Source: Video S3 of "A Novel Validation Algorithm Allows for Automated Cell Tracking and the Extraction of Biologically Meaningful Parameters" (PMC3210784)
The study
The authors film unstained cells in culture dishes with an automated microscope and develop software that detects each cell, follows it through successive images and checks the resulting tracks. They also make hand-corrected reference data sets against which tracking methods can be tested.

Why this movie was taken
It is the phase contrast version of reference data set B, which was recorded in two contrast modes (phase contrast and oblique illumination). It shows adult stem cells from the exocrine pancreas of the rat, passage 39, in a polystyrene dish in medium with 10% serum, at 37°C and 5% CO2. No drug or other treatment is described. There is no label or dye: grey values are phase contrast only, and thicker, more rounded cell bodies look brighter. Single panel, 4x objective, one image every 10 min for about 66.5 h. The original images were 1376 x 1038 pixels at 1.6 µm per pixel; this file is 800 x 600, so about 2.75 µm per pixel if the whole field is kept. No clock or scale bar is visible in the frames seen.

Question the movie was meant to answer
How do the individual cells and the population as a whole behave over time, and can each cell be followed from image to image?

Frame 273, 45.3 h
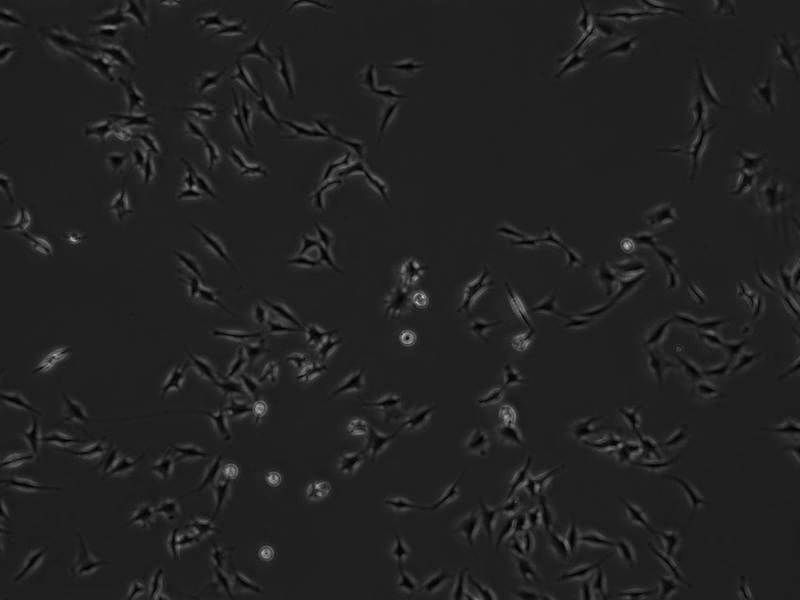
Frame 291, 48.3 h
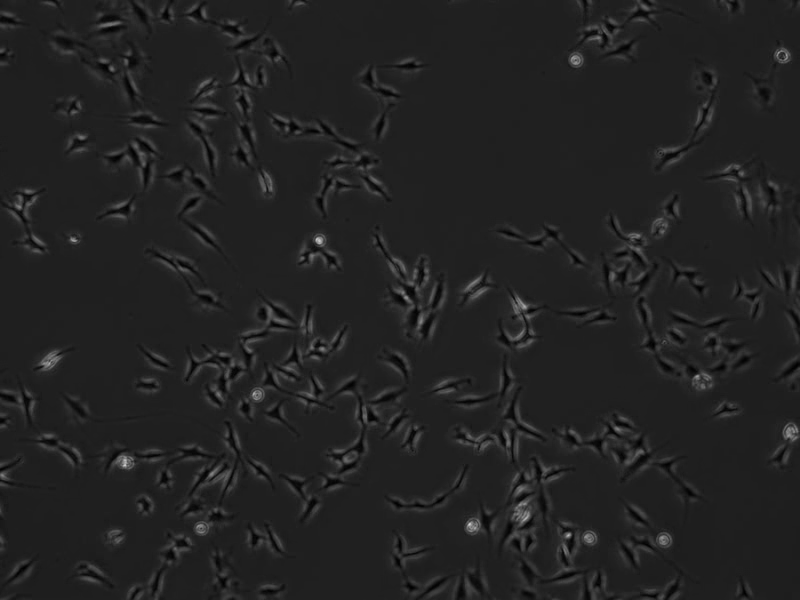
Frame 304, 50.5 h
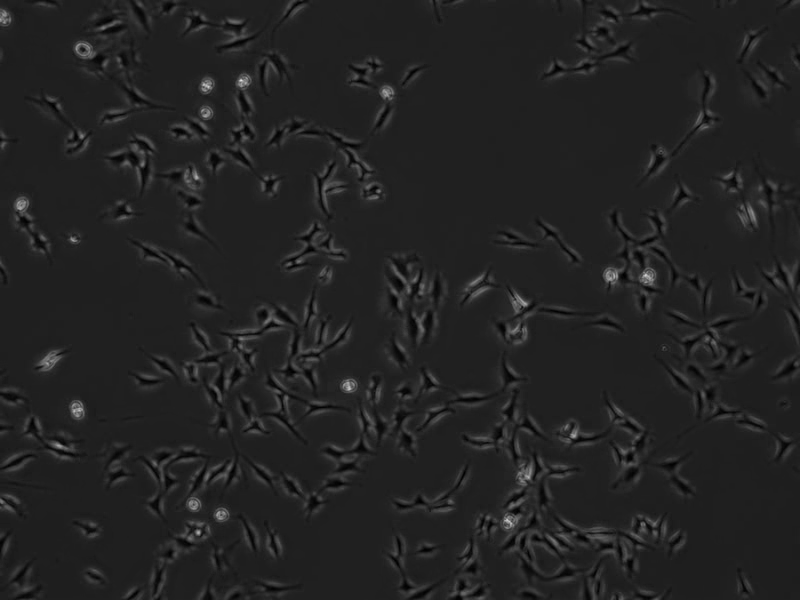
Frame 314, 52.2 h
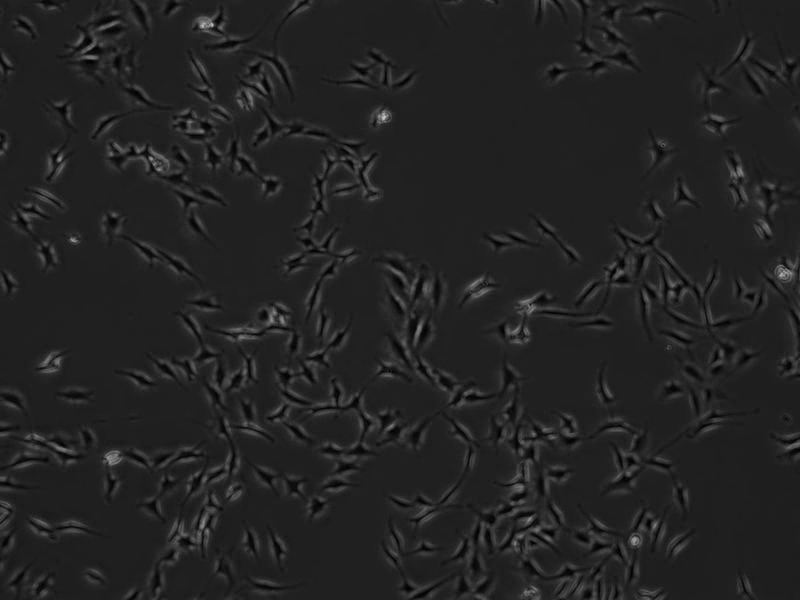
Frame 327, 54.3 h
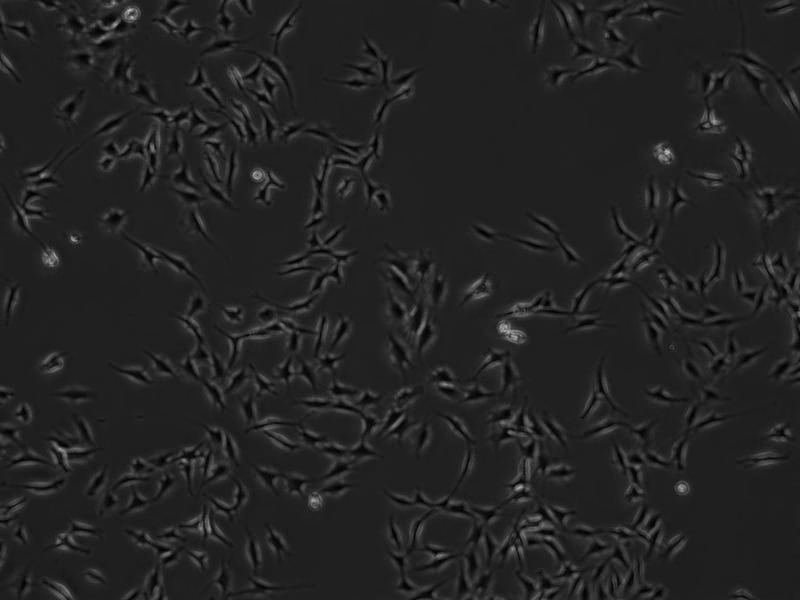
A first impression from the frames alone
Cells of different founders enter mitosis in the same local burst, twice. Seen: three neighbours are spheres together at 45.8 h, and about eight left-hand neighbours round within about 40 min before 57.0 h. From the authors' tracked genealogy, as cited in the notes, both bursts mix descendants of one tracked founder with cells of other founders. Established: relatives can share cycle timing, which does not by itself align unrelated clones. Inference: a shared start after plating, local coupling by contact or secreted factors, a common microenvironment, or chance with similar periods. A repeat about 11 h later shows only that two clocks with similar periods stayed in phase, so it does not prove coupling.

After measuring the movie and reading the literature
Two division bursts mix families; coupling not shown
In one dish, groups of neighbouring cells from at least two families round up and divide together twice, about ten hours apart, and the pattern is explained mainly by relatives keeping time with one another, while any extra effect of being neighbours is weak, inconsistent and not proven.

What is untested comes first: I had one usable dish, no treatment, and not the authors' full tracks. Cause cannot be settled here.

These rat pancreatic cells round into bright spheres for about half an hour and then give two daughters. I detected 568 such events. The observation holds. At 45.8 h three neighbours stand as spheres in a row, and the middle one is outside the family the authors coloured in Video S4. Within frames 268-283, eight family and eight other cells divide in the same area; in frames 333-348 it is 12 and 13. Of those others, 7 of 8 and 9 of 13 trace back to other founders, four in each burst. The left-hand group at 57 h may hold only two families, because four cells are untraced. My tracker gave the right founder for 21 of 30 known family divisions; at least three went to a neighbour.

The strongest pattern is kinship. The coloured family's eight cells divide within 1.5 h in the first burst. Pairs of one family coincide two to three times more often than a uniform spread gives (59 of 151 pairs against 19.4 in frames 230-300).

Strangers side by side are a weaker case. Over frames 230-360, 84 of 1100 near pairs (7.6%) and 1364 of 18583 far pairs (7.3%) coincided, p=0.38. Founder 32's family, 400-450 um away at the first two rounds, already divided nearly in step; that is one of six neighbours measured.

Several measurements go the other way. In the first burst near pairs coincided more than far ones (29 of 153, 19.0%, against 11.9%, p=0.022). Pairs below 50 px and at 80-150 px exceed the random-phase null, and around the coloured family coincidence falls with distance. Far cells were then out of step, so dish-wide timing does not explain that burst. Relatives mistaken for strangers, a shared patch of surroundings, or coupling could each do this. I therefore lower family clocks plus chance and mild common timing to about 65%.

The second burst follows from two similar periods, as the reader says. The paper plots a balanced tree and sibling symmetry (Fig. 12) but, in the passages read, does not test strangers by distance. Lineage synchrony is known in isolated marrow stromal colonies, and other work with spatial controls favours inheritance. Repetition could not be tested, since my detector failed on oblique images. The authors' tracks of data set B would be the next step.

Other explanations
1. Local coupling by contact or secreted factors: about 0.1. For: the excesses within about 150 px listed above. Against: near no better than far pooled and in burst 2; clone 32 in step before approach (1 of 6 neighbours). Label 37 starts at 103 and 122 and later sits nearer (280, 342), but it merges two adjacent founders, so convergence is untested.
2. Hidden kinship: sisters seeded together before filming, or relatives my tracker called strangers. About 0.1 as main cause of the local excess. For: at least 3 of 9 tracker misses went to a neighbouring founder. Against: founder 18, touching the tree founder at the start (24 px), first divides at frame 141, not 79, so that pair was out of step.
3. Common start after plating: contributor, not sole cause. For: far pairs exceed the null in frames 60-230 (328 vs 213) and 300-360 (1061 vs 935). Against: not in 230-300.
4. Common microenvironment: about 0.1. A patch of roughly 400 um would fit the 80-150 px excess; cannot be separated from 1 or 2 in one dish.
5. Artefact or dying cells: about 0.01; spheres yield two daughters. Remaining probability: other.

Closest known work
Nearest: PMC13473582 (passages opened), 32 bone marrow stromal colonies: divisions within a generation more synchronous than a non-interacting model; the authors think contact unlikely. Same: within-clone synchrony in an adherent stromal culture. Differs: isolated clones only, colonies in contact discarded. Left as new here: only a count of clones in contact, with no clear neighbour effect.
PMC7018508 (passages opened): cycle lengths correlate up to second cousins, spatial inhomogeneity did not explain it. Differs: cycle length, not phase match between clones.
PMC6299096 (passages opened): sisters share fate, unrelated cells at similar distance do not. Differs: fate under drug, not mitosis timing.
PMC9822260 (abstract only): interdivision correlations on lineage trees.
Five searches found no paper on local mitotic bursts mixing clones.

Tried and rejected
Label-free space-time clustering shows near excess (184 vs 104.1 at 25-50 px), but mixes relatives and strangers. A clone-shuffle null without wrap was biased low and replaced by a wrapped one. Shift curves of tree times against neighbours had no peak at zero shift within 60 px: burst 1 5 at zero, 6 at +4 and +28; burst 2 4 at zero, 18 at +20 and +24. First oblique run returned nothing; the second failed its check. Convergence of clone 37 could not be tested.

